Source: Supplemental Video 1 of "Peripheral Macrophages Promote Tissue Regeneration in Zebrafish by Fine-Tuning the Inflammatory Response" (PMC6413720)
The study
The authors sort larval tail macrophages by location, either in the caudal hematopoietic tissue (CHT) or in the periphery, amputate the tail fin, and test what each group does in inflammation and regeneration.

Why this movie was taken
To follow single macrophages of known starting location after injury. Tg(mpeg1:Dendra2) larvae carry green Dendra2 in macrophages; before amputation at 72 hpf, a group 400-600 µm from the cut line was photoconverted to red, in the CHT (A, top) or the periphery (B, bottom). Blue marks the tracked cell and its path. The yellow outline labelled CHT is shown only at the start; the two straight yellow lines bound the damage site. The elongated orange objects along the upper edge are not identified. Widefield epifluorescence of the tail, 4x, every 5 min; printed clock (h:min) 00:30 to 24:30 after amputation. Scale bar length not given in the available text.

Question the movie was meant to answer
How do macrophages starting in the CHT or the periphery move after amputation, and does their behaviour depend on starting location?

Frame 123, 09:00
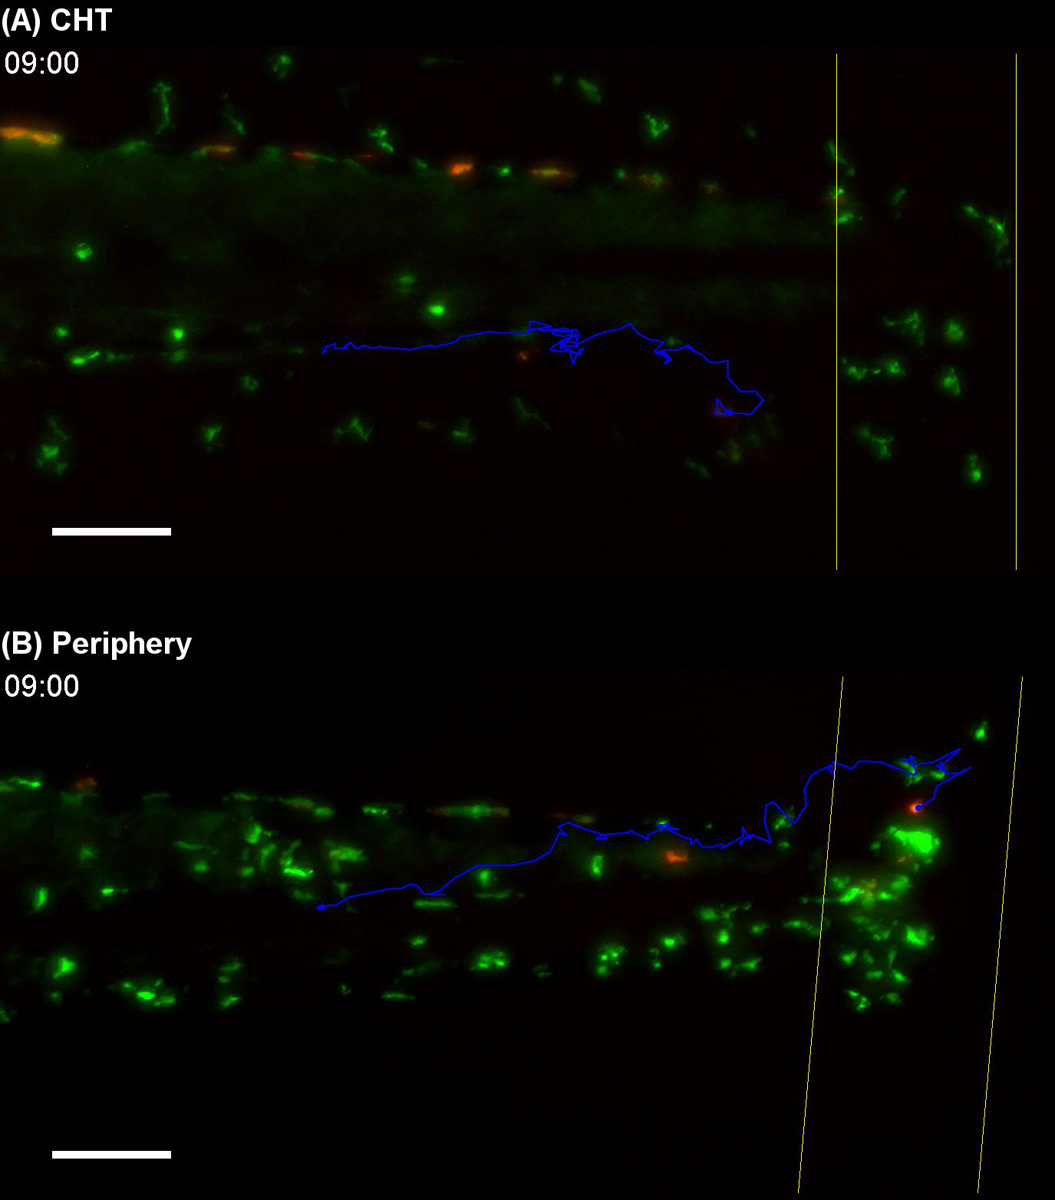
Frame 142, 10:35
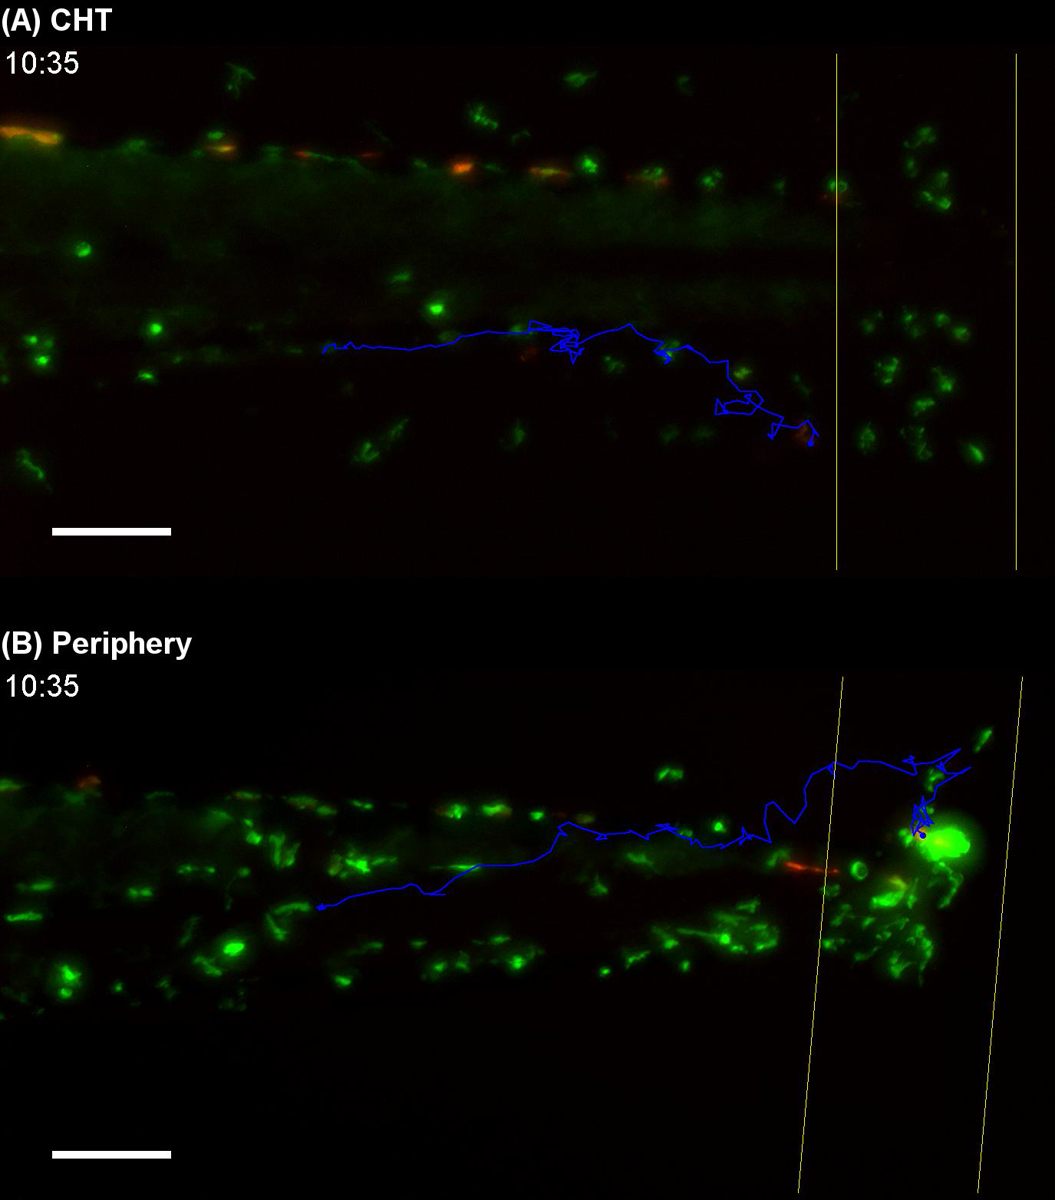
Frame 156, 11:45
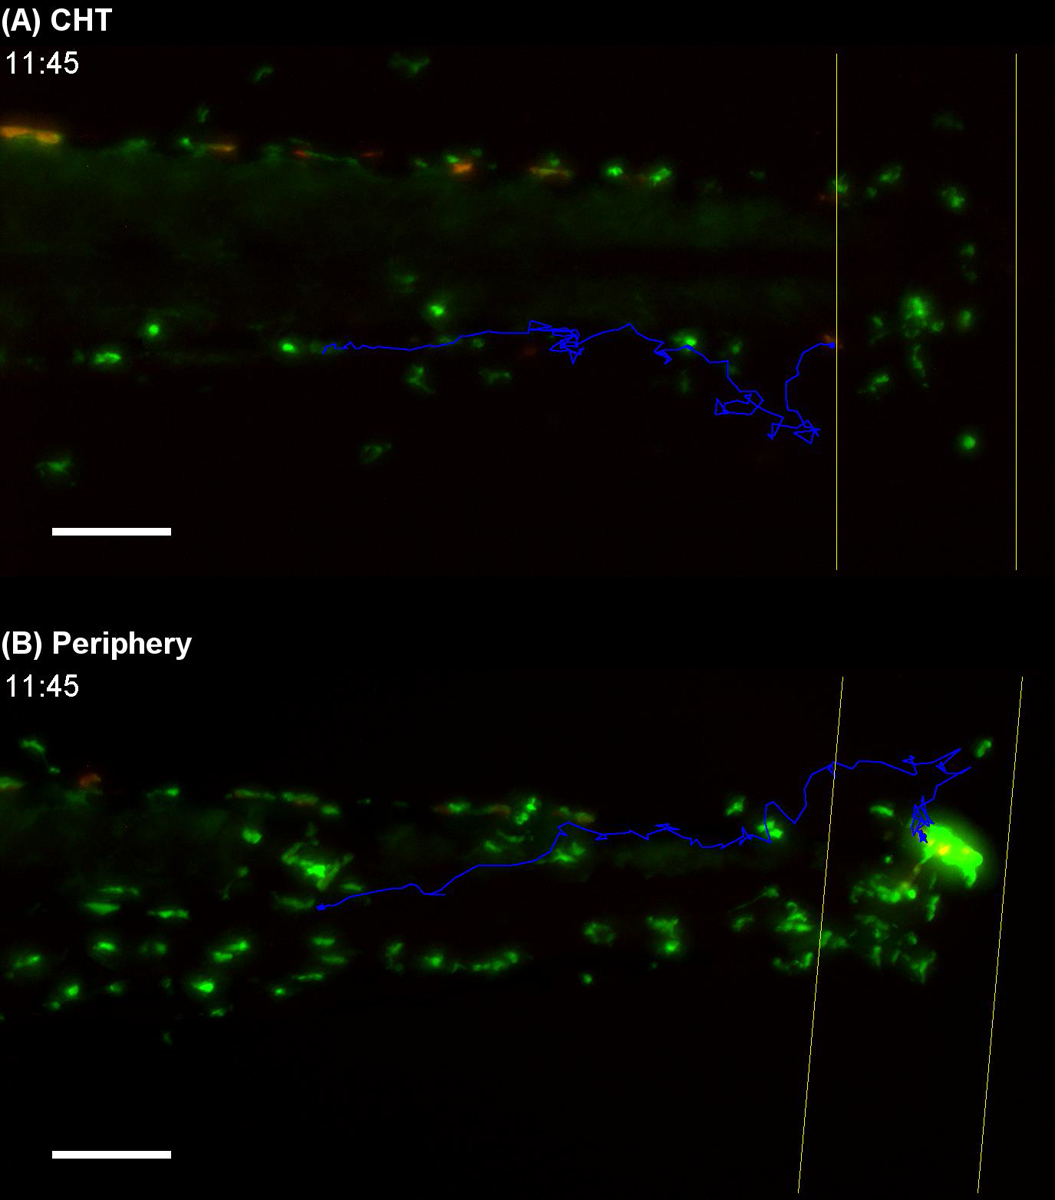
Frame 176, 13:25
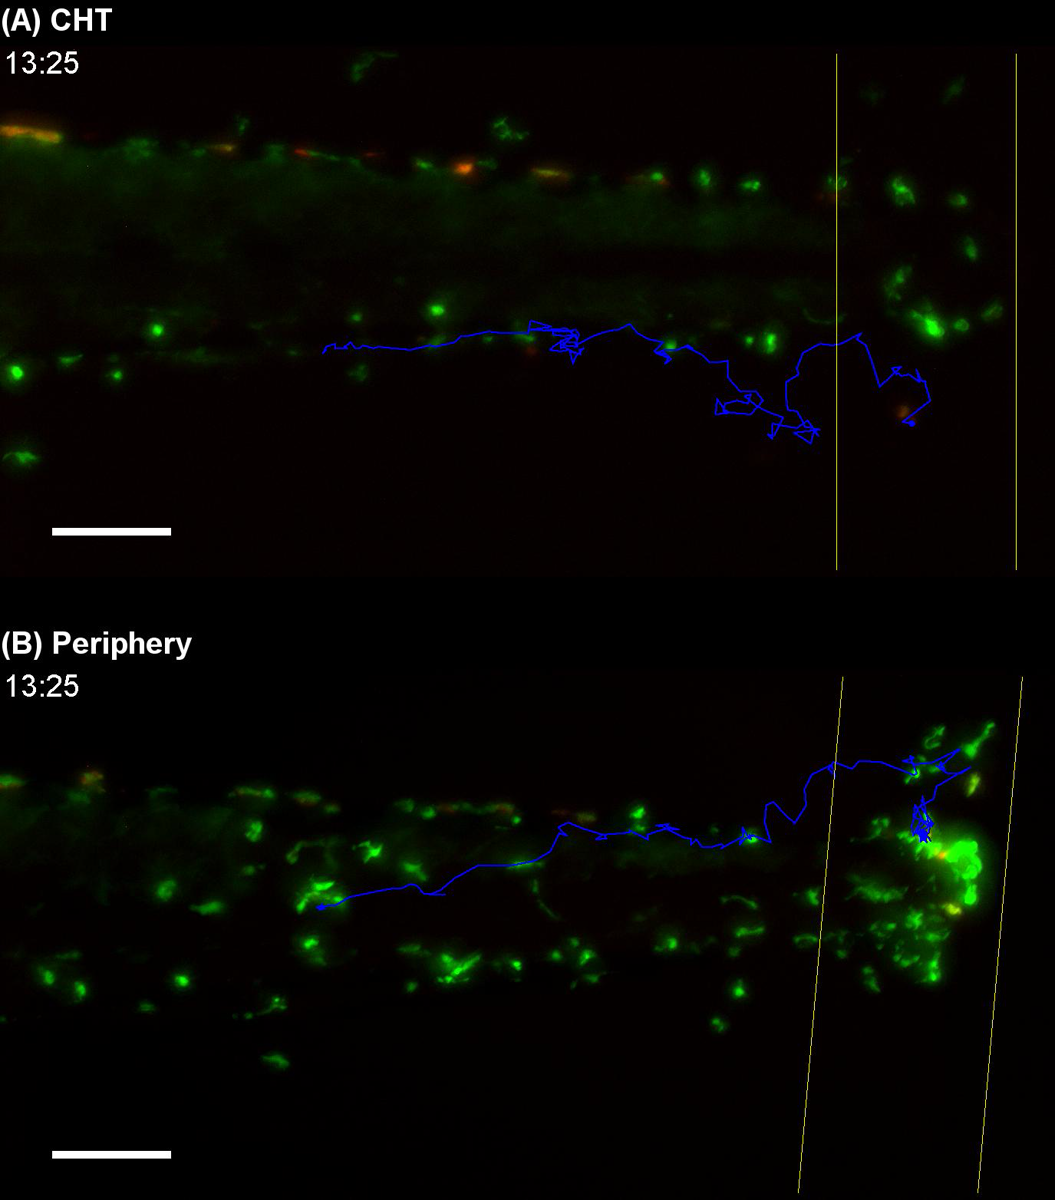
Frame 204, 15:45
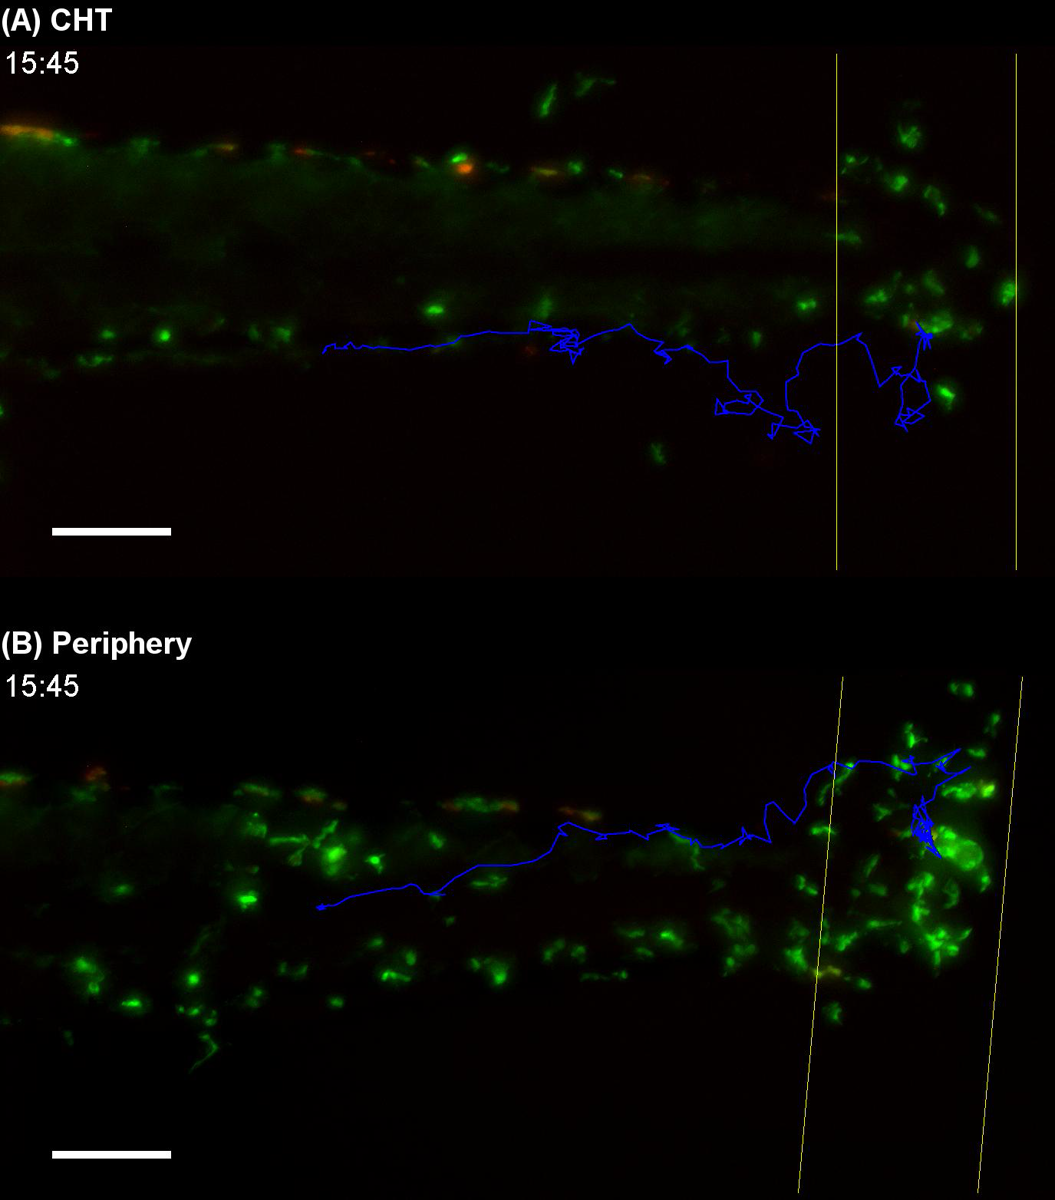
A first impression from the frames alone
Wound macrophages condense into a very bright rounded mass that hollows and later breaks apart. Seen: at 07:35 and 08:20 the cells form a loose band. By 09:00-09:05 a bright clump appears, about when the tracked cell comes down to this level. By 09:50-10:30 it is a smooth, glaring, nearly round body, by 13:25 it is lobed, by about 14:55-15:45 it looks ring-like, and by 19:00 it is split into clusters. The CHT larva forms nothing comparable. Inference: this is more than ordinary accumulation at a cut. It could be swarm-like aggregation with relayed attraction, macrophages walling off dead tissue, cell fusion, or one macrophage swollen with engulfed material. The hollow stage fits a core that is later cleared. Widefield glare and saturation hide the cell number, and this is one larva.

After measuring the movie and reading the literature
Wound macrophages pile into a temporary dense ball
In one of two injured fish larvae, immune cells at the cut tail packed into a very bright lump for several hours and then thinned out, and two colour-tagged cells seen over or in it stayed compact spots, so a crowd of separate cells is the likeliest reading.

No test of depth, nuclei, dead cells or repetition is possible here, so the claim is limited to one ball in one of two larvae.

After the tail fin was cut, macrophages in the Periphery larva gathered as separate cells along the stump. From about 08:35 the dorsal part drew together into one bright body. Its area rose from 338 px at 08:05 to 2,301 px at 12:25 and was 484 px at 16:05. This was not a display effect: peak brightness elsewhere in the fish stayed about level during growth, nearby cells stayed sharp, and the trunk did not shift. About half of the ball's pixels are saturated, so its smooth look is partly clipping and its cell number is unknown. The other larva has far fewer cells at its wound and is no real control. A smaller clump had already formed at 02:00-04:00.

The red label gives a test the first reader did not use. An orange macrophage at the lower edge lies within the outline by 10:45 and at the far edge by 11:00. A bright red one enters the outline at 11:20-11:30. In neither did the label visibly spread through the mass; at about 13:00 one orange cell emerges and becomes a free cell. Two entries and one exit favour a heap of individual cells over one fused or overfed cell (inference). Limits: some red peaks were blurred, a faint diffuse red glow was not corrected for, which cell left is unknown, and no tracer tests the first smooth ball at 09:05-10:30.

The breakup is seen as separate cells. The light budget is only partly in line: the outer ring gains while the near ring does not, and clipping hides the true peak. A 28 um ring at 14:20-15:05 is a small remnant seen by eye; my detector failed on it. Hollowing and clearing of a core are therefore not shown.

Swarm-like attraction came out against: surrounding cells showed no net inward drift, and an imposed 10 um/h was recovered as 6.9. A brief burst remains possible.

The passages I read in the source paper do not mention the ball. Its 6 h stills show a tissue bulge on the stump and looser macrophage clusters in 4 of 4 larvae, with a comparable ball in none. An extruded notochord bead is known after tail excision, but this ball lies dorsal of the midline. Transient neutrophil clusters at this wound and macrophage aggregates at another wound (abstract only) are known. This is one clear example of a known kind, of modest interest.

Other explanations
1. Fusion into a giant cell: for, smooth outline at 09:30-10:30 and faint diffuse red; against, label stays in discrete spots (0 of 2 spread) and 1 labelled cell leaves. A fusion confined to the first ball is not excluded. About 7%.
2. One macrophage swollen with engulfed material: for, the 28 um late ring; against, growth from many cells and more than one labelled spot. About 4% for the whole mass. For the late ring, one vacuolated cell and a few cells round debris cannot be told apart.
3. Relayed swarming: for, rapid growth 08:35-09:10. Against, tracking of local maxima 25-80 um away found no net inward drift: 0.9 +- 2.1, -1.4 +- 1.7, 0.7 +- 1.0 um/h (n = 143, 260, 389 steps). With 10, 20, 30 um/h imposed, the tracker measured 6.9, 14.6, 22.5, so sustained drift of about 10 um/h would show. The calibration shifted detected positions and is not an independent positive case; a short burst is not excluded. About 10%, overlapping the pile.
4. Macrophages covering extruded notochord or dead tissue: for, a stump bulge in the paper's stills; against, the ball's dorsal position, and dying cells at 24 hpa lie centrally. Overlaps the pile; about 35% for such a core.
5. Focus, exposure or saturation artefact as sole cause: about 2%; saturation does exaggerate smoothness.

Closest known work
Nearest opened: PMC8298094 (passages), transient neutrophil swarms at the zebrafish tail-fin wound that form, dissipate and re-form. Same: wound, age, transient clusters. Differs: neutrophils, shorter-lived (<1 h for the transient type). Left as new: the same kind of event in macrophages, lasting hours, in 1 larva.
Nearest by topic but NOT opened (abstract): PMC9503817, macrophages aggregate compactly over a punctured larval zebrafish brain; it says aggregation at injured sites has long been observed. Its full text could narrow the novelty further.
PMC6167316 (opened): tail excision extrudes notochord cells as a bead on the stump; a candidate core. No macrophage passage came up in my search.
PMC5596562, PMC13234416 (opened), PMC7917198 (opened), PMC6309551 (opened): fin, wound or notochord injury; no macrophage clumping found with the words searched.
PMC8648768 (opened): only cites Uderhardt et al. 2019 on macrophage cloaking, which I did not open. PMC7372224: abstract only, neutrophil swarm mechanism.

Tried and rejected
Focus, exposure and stage drift as sole cause: rejected. Fusion and single swollen cell: disfavoured by 2 tracers, not excluded for the first ball. Swarm inflow test: negative. Automatic ring detection: failed; it locked on gaps, including holes from masking the blue track, so hollowing rests on the eye. Dispersal budget: mixed, outer ring rises and near ring does not. Not done: cell counts in the ball (saturation), unsaturated photometry, red bleed-through correction beyond a fixed 0.15 x green.

